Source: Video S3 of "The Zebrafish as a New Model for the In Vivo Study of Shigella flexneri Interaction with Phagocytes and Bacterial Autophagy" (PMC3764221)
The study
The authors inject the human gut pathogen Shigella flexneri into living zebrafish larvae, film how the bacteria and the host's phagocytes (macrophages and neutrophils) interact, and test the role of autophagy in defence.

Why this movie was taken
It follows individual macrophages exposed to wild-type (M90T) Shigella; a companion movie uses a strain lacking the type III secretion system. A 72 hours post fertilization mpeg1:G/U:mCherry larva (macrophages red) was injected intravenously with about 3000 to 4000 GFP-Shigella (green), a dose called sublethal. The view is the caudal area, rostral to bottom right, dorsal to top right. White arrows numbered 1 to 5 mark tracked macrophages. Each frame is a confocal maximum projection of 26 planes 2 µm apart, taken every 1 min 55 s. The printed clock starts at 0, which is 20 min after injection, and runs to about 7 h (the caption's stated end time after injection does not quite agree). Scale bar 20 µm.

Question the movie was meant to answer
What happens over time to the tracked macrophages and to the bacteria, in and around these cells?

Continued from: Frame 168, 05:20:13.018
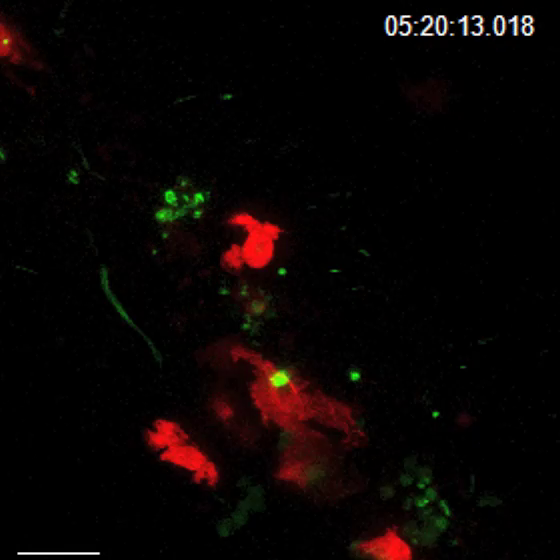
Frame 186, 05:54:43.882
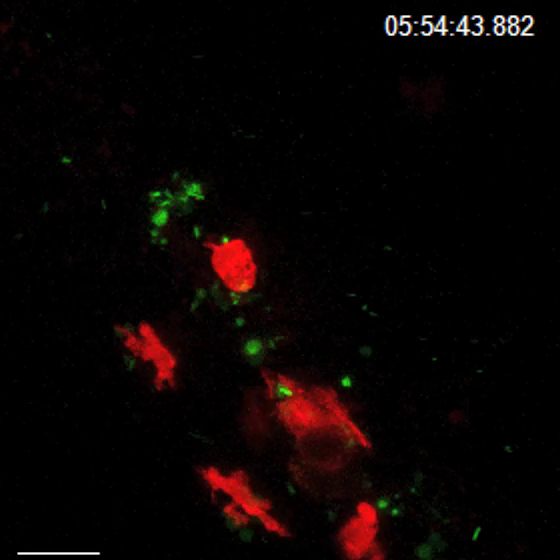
Surviving macrophages are now breaking up or processing the clustered *Shigella* they hold. The compact GFP clump stayed bright on its group macrophage until 5:43:14, then opened abruptly: one frame later, at 5:45:09, only rods and a dim patch lay over that cell's mCherry. A diffuse GFP body lay against the cell's edge at this time and stood clear of it, just caudally, by 5:50:53. Such a sudden change suits a vacuole or cluster bursting apart, or partial removal by an unlabelled phagocyte, better than slow digestion. Distinct rods persist, so killing is incomplete.

The macrophage near 2's remains showed GFP spots over its body by 5:31:43, then dark vacuole-like spaces as it rounded up. It probably engulfed some of the bacteria from 1's dim carrier, whose own mCherry is no longer distinguishable. Macrophage 2's remains still contain separate rods.

Another macrophage crawled caudally past the group, while the rostral GFP clusters thinned, through uptake or dispersal. The long ventral thread had gone by 5:22:08, the frame after it was seen, so it was a bacterium moving through rather than a lodged filament.

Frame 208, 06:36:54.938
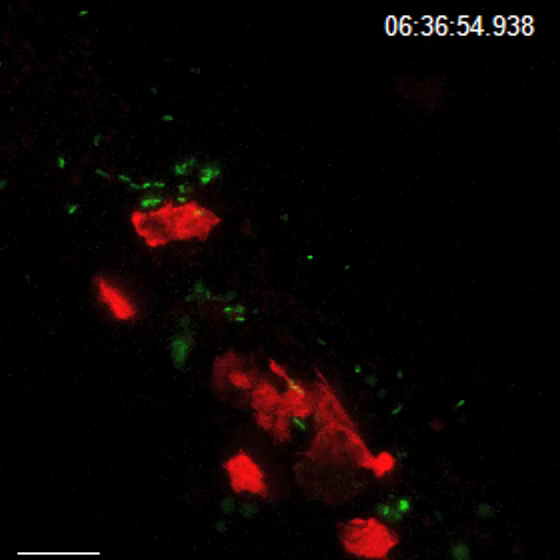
A surviving macrophage is now working on macrophage 2's remains, but their *Shigella* persist. It left the debris of 1, reached the clump with a process by 5:58:34, had GFP over its body by 6:15 and rods over it at 6:23. It now lies against the clump with dark vacuole-like spaces and little GFP inside, consistent with digestion, acid quenching or bacteria that only touched it. The clump itself has loosened into distinct rods, some lined up caudally. Dispersal could explain this; growth is possible but no division is shown.

The diffuse GFP body beside the macrophage group moved about 20 µm caudo-ventrally between 6:10 and 6:23, elongating and later dimming, then turned partly back. This favours an unlabelled phagocyte, probably a neutrophil, carrying degraded bacteria.

Rods have stayed on or in the group macrophages throughout, so they resist rapid digestion if internalised. The group's caudal part has become lobed and a rounded knob caps its rostral end; both could reflect ruffling or early stress, but no lysis is visible.

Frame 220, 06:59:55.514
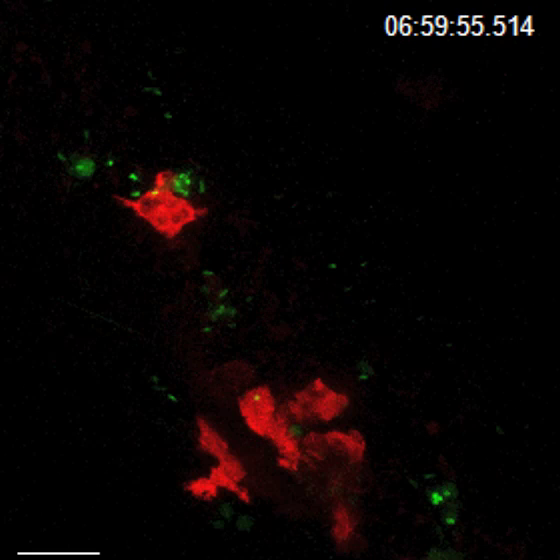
The macrophage at 2's remains has now very probably internalised some of their *Shigella*. GFP spots lay within its body from about 6:43, two by 6:48, then faded to little more than a spot at the edge by 6:59, leaving several dark vacuoles. "Only touched it" is therefore less likely; digestion or acid quenching fits. Most caudally aligned rods have gone, and a rounded cluster of GFP blobs remains against the cell.

The diffuse GFP body paused until about 6:50, then apparently travelled some 45 µm caudally to this debris in under ten minutes, rounding up again beside it. Its average of about 5 µm/min, with a first step near 10 µm/min, suits a migrating neutrophil, though it is unlabelled.

The group's macrophages separated and kept changing shape; its rostral knob had gone by 6:40, favouring ruffling over stress. The elongated ventral macrophage blurred and dimmed gradually, probably leaving the imaged depth rather than lysing.

All five tracked macrophages died, yet untracked phagocytes have cleared much of the *Shigella*. Scattered rods persist, so containment is incomplete.

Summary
Macrophages and other phagocytes in the larva's tail capture *Shigella* from blood and tissue, but heavily exposed macrophages can die and leave bacteria for others to clear. At clock 0, bacteria filled both vessels and the tracked macrophages carried unequal loads. By about 36 minutes, packed macrophages 3 and 5 had become smooth spheres, while lightly loaded 4 kept moving. Streaks of circulating bacteria fell steadily from the first minutes, by about 40% at 0:57 and 80 to 90% at 1:43.

The tracked macrophages then lost their mCherry, very probably through membrane rupture. Four did so within one frame, under two minutes: 3 at 2:03–2:05, 5 at 3:39–3:41, 1 at 4:07–4:09 and 2 at 4:40–4:42. Macrophage 4 dimmed over some 15 minutes before its outline vanished at 2:18–2:22. Macrophages 1 and 2 blebbed for one and a half to two hours first; the arrows exchange these two between 2:04 and 3:54, so which of them died first is uncertain. Each death left GFP bacteria or fragments behind. Untracked macrophages took up some remains, notably those of 4 at about 2:45, and unlabelled cells, probably neutrophils, apparently carried others. By 7:00 little GFP remained, but scattered rods persisted.

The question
The movie answers this partly. All five tracked macrophages hold or bind *Shigella*, and all five lose their mCherry while neighbours keep theirs, so death is well supported. The frames at 2:04:38, 2:21:53, 3:40:30, 4:09:16 and 4:41:52 show the losses. GFP falls strongly in blood and tissue (compare 0:00, 2:52 and 7:00), and released bacteria persist in clumps, disperse or enter new phagocytes.

The movie does not show whether death is pyroptosis, whether bacteria reached the cytosol, or whether fading GFP means killing, quenching or departure. It cannot by itself assign the deaths to type III secretion. In companion Video S2, macrophages loaded with the secretion mutant are also round and packed at the start, yet all six keep their reporter at about two hours, so rounding under load need not mean death. Macrophage death in this model is reported to require type III secretion, by a mechanism not fully understood (PMC5894947).

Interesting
1. Burden did not set the time of death. Packed 5 outlived lightly loaded 4 by about 80 minutes, and the deaths followed different courses (long rounding then one-step loss, gradual dimming, prolonged blebbing). Different death pathways or bacterial locations are possible. The timing is clear, the cause speculative; caspase and membrane-integrity reporters, with galectin marking of ruptured vacuoles, would test it.

2. A second host may succeed where the first failed. The macrophage that engulfed 4's remains stayed intact for over an hour, and their bright GFP spots were gone within about half an hour. Packaging in debris or fewer active bacteria could favour digestion. I am fairly sure of uptake, less of killing; a pH-insensitive bacterial reporter and a viability reporter would separate killing from quenching.

3. Blob-filled GFP bodies without mCherry moved stepwise to stalled macrophages and debris, one at roughly 5 µm/min. They are probably neutrophils scavenging or relocating bacteria, with moderate confidence; a scavenger role for neutrophils is reported in this model (PMC5894947). An mpx- or lyz-labelled larva would identify them, and neutrophil depletion would test their contribution.

